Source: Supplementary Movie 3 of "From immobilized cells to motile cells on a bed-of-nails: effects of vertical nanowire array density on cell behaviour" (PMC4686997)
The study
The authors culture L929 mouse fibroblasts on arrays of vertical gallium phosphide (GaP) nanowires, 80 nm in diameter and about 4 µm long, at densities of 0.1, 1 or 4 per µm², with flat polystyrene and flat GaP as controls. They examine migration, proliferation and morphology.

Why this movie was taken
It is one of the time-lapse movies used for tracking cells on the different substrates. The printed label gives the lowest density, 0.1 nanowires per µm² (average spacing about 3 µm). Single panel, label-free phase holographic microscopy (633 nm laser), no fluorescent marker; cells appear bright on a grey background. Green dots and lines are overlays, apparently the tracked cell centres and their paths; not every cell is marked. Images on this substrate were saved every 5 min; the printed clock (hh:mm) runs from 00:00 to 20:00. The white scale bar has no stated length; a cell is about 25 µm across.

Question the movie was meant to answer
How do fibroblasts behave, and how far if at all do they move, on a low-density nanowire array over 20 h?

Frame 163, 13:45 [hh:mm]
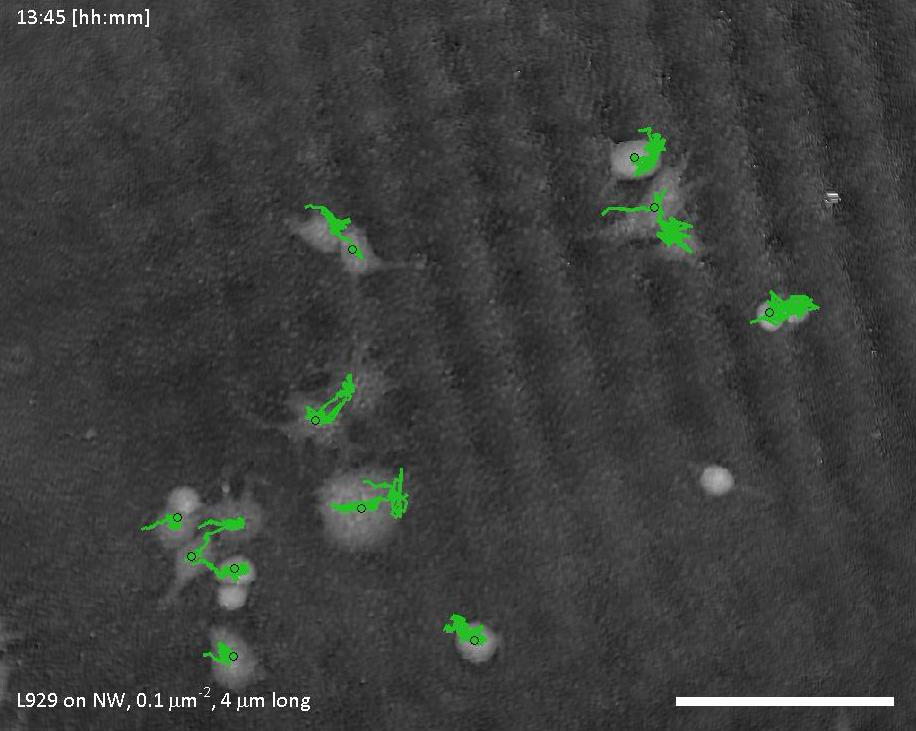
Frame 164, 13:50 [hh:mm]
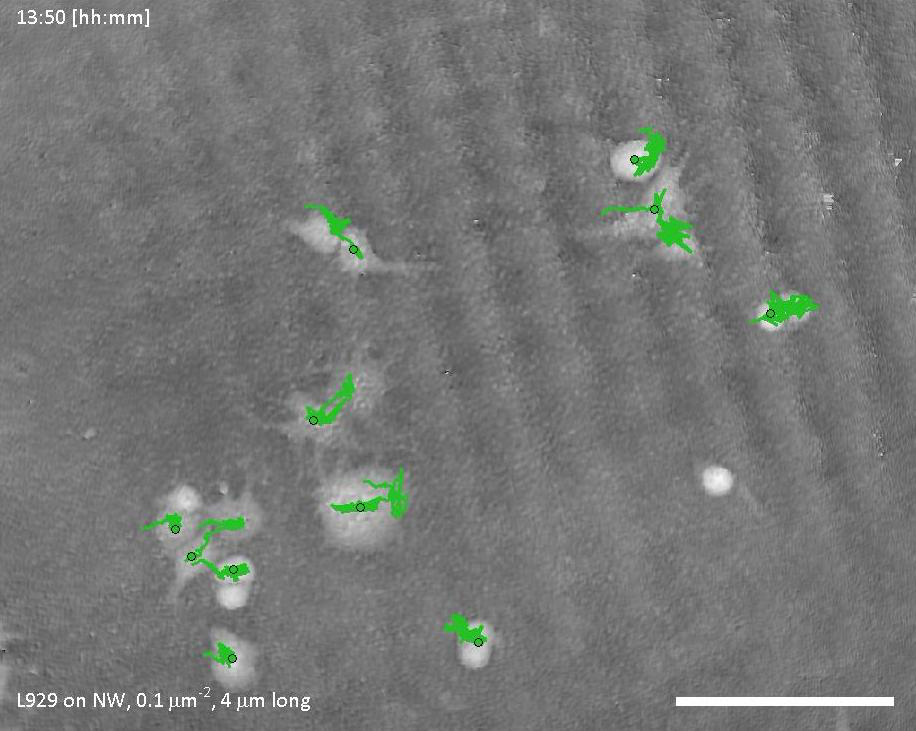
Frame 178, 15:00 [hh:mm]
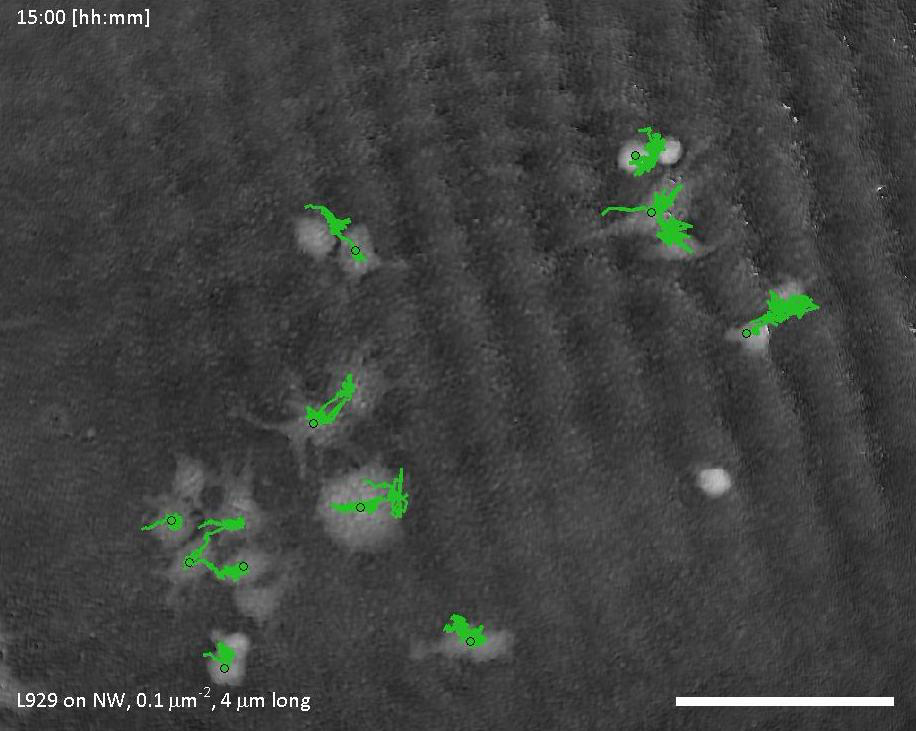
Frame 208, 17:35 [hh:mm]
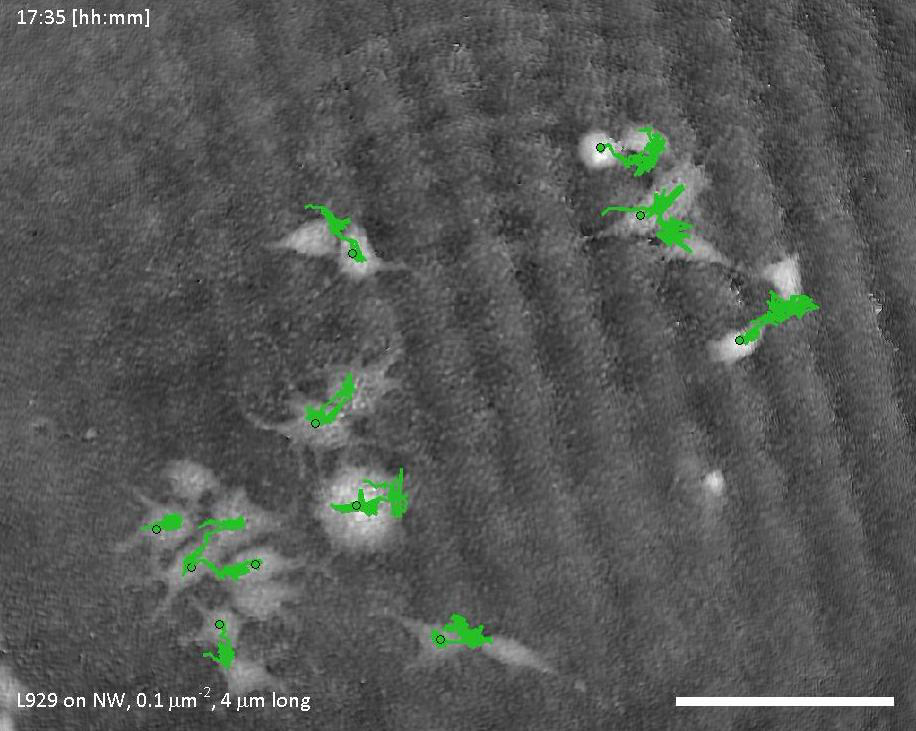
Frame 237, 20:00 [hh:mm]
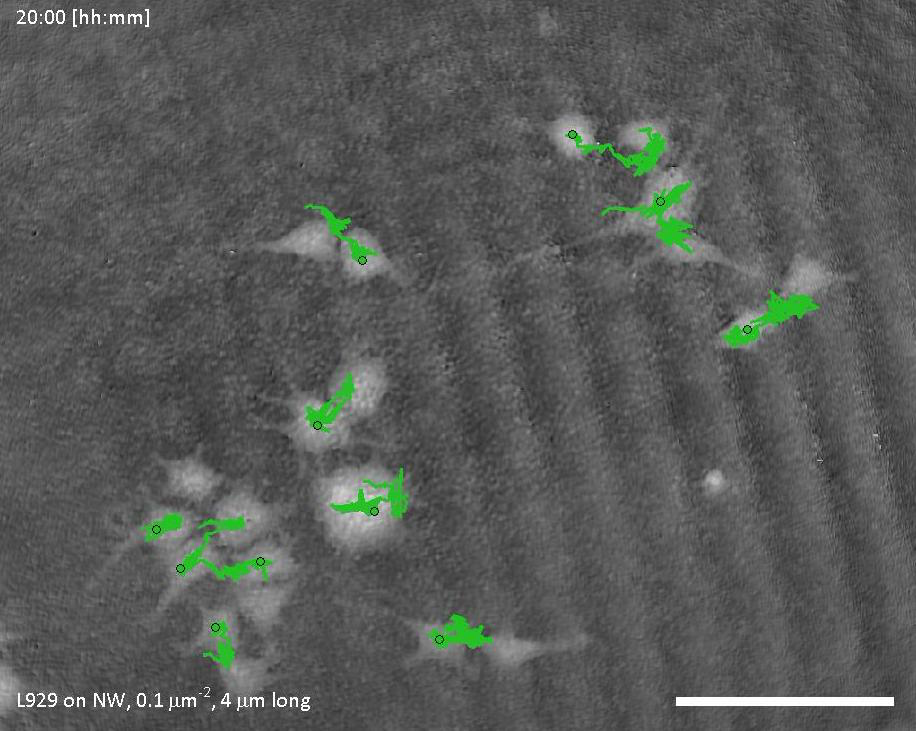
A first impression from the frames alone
A daughter that stays nearly round makes one of the clearest sustained displacements in the field. Seen: this pair remains round and bright for about five hours after splitting (about 14:50), while most other daughters thin within roughly an hour or so. The outer one moves off after about 16:20, reaching a separate position by 17:10 and lying farther away at 20:00, with no visible lamella or tail. Its sister stays behind near the original site. Established: fibroblasts can move in rounded, contractile, weakly adherent modes when adhesion is low. Inference: the well-spread cells seem tethered, so poor spreading may permit movement here. Passive rolling or push from the spreading progeny below could look the same, though only one sister moves, which argues against whole-field drift.

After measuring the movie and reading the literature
Newly divided fibroblast creeps away from its sister
After a fibroblast divided on a sparse bed of nanowires, one compact daughter crept about 30 µm over several hours and then stopped, and the paper's own Figure 4 already shows these same two cells and explains the movement as brief release from the nanowires at division.

What cannot be tested comes first. Nanowires, adhesions and actin are not visible, no flow or inhibitor control exists, and this is one recording. The cause of the movement is therefore inferred.

A fibroblast near the top of the field divides at about 14:50 on the sparse array. One daughter moves left while the other stays. Supplementary Movie 6 is a crop of the same recording without tracking marks (template correlation 0.97), so I tracked both there. The outer daughter moved 29 µm net by 19:50. From 16:20 it moved 21.4 µm with a net-to-path ratio of 0.71, while its sister moved 1.4 µm. Fixed debris and spread cells shifted by less than 1 µm. The movement is real, and it was the largest among 8 daughters of 4 pairs tracked for five hours.

The description needs correcting. The sister becomes oval (aspect ratio about 1.7). The mover stays compact, but its projected area grows from 125 to 217 µm2 in two hours and it shows a pointed process at about 15:40-16:20.

Poor spreading does not predict movement. Of three daughters with a median aspect ratio below 1.3, only one moved more than 15 µm, and the most compact moved least, 3.5 µm; an elongated daughter moved 17.5 µm. The mover stopped by about 22:10 while still fairly compact, although larger and slightly longer than before. The sample is small and blebs cannot be seen, so a rounded mode is not excluded. Passive rolling is unlikely because neighbours stay put, the motion arrests and the cell divides at about 27:00. A push could help early, but movement continues after a gap opens.

The source paper already gives the event. Its text says cells at this density move a short distance after division until they meet nanowires. Figure 4 shows these very cells at 12:10, 14:55, 16:05 and 25:35, draws their tracks, and says division releases one or both daughters. Figure 6b shows nanowires protruding into cells at this density, in keeping with pinning.

Two results sit less easily with that account. Five of 8 daughters moved 12 µm or less in five hours, so division does not generally set daughters moving, and this mover barely shifted in its first hour. In the next pair, the daughter the legend calls migrating moved 3.5 µm and the one it calls stationary 12.0 µm in my five-hour window, though the figure covers a longer time.

No independent repeat was found: the other movies were inspected at a few time points or not analysed. Verdict: a real, already reported event in one pair; the rounded-migration reading is not supported.

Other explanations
1. Rounded, weakly adherent (amoeboid/bleb) movement enabled by poor spreading (first reader): about 7%. For: the mover is compact and moved farthest of 8. Against: of 3 daughters with median aspect ratio below 1.3, only 1 moved >15 µm, and the most compact and smallest (1.16, 124 µm2) moved least, 3.5 µm; an elongated daughter (2.8) moved 17.5 µm. The mover itself stayed compact while stationary at 22:10-26:30, though its aspect ratio had risen to 1.37 and area to 282 µm2, so that comparison is not perfectly matched. Its mother was compact and moved only a few µm. Blebs cannot be seen at 5 min; not excluded.
2. Push by the spread cell below or by the sister: about 8%. For: movement is away from both; contact early. Against: movement continues at 5.3 µm/h after a gap opens. 
3. Passive rolling or convection: about 5%. For: compact shape. Against: sister and debris fixed; motion arrests; the cell later divides; the untracked round cell at right stays in place by eye (not measured). No fixed-cell or flow control exists.
4. Drift or overlay artefact: under 1%; measured drift <1 µm.
5. Ordinary crawling with a lamella too thin to see, needing no release event: about 5%. For: growing area and pointed process. Not testable here.

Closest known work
Nearest: PMC4686997 (source, opened): the same cells, event and timing, with an explanation. Left over: only the speed, shape and sister comparison measured here; nothing conceptually new.
PMC4282547 (opened, passages): same group, L929 on 1 per µm2 GaP nanowires; reduced motility, daughters separate and respread on controls; passages read do not describe post-division release.
PMC10104879 (search opening only, not opened): mitotic cells reduce matrix adhesion; different system.
PMC4328143 (search opening only, not opened): contractility-driven stable-bleb migration in zebrafish; the kind the first reader proposed, no bleb evidence here.

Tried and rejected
Automatic tracking of green markers in the main movie failed, with tracks collapsing onto neighbours; none of those numbers is used. Tracked the unmarked Movie 6 instead, dropping failed reconstructions. Extended to 8 daughters of 4 pairs: the right pair starts about an hour after its split, and one daughter of the last pair ends over a spread cell and is unreliable. My earlier statement that the next generation repeats 'one moves, one stays' is withdrawn as a measurement: it is the legend's statement and my 5-h tracks do not reproduce it. Thinning times of other daughters were not measured, so 'most thin within an hour' is unverified.

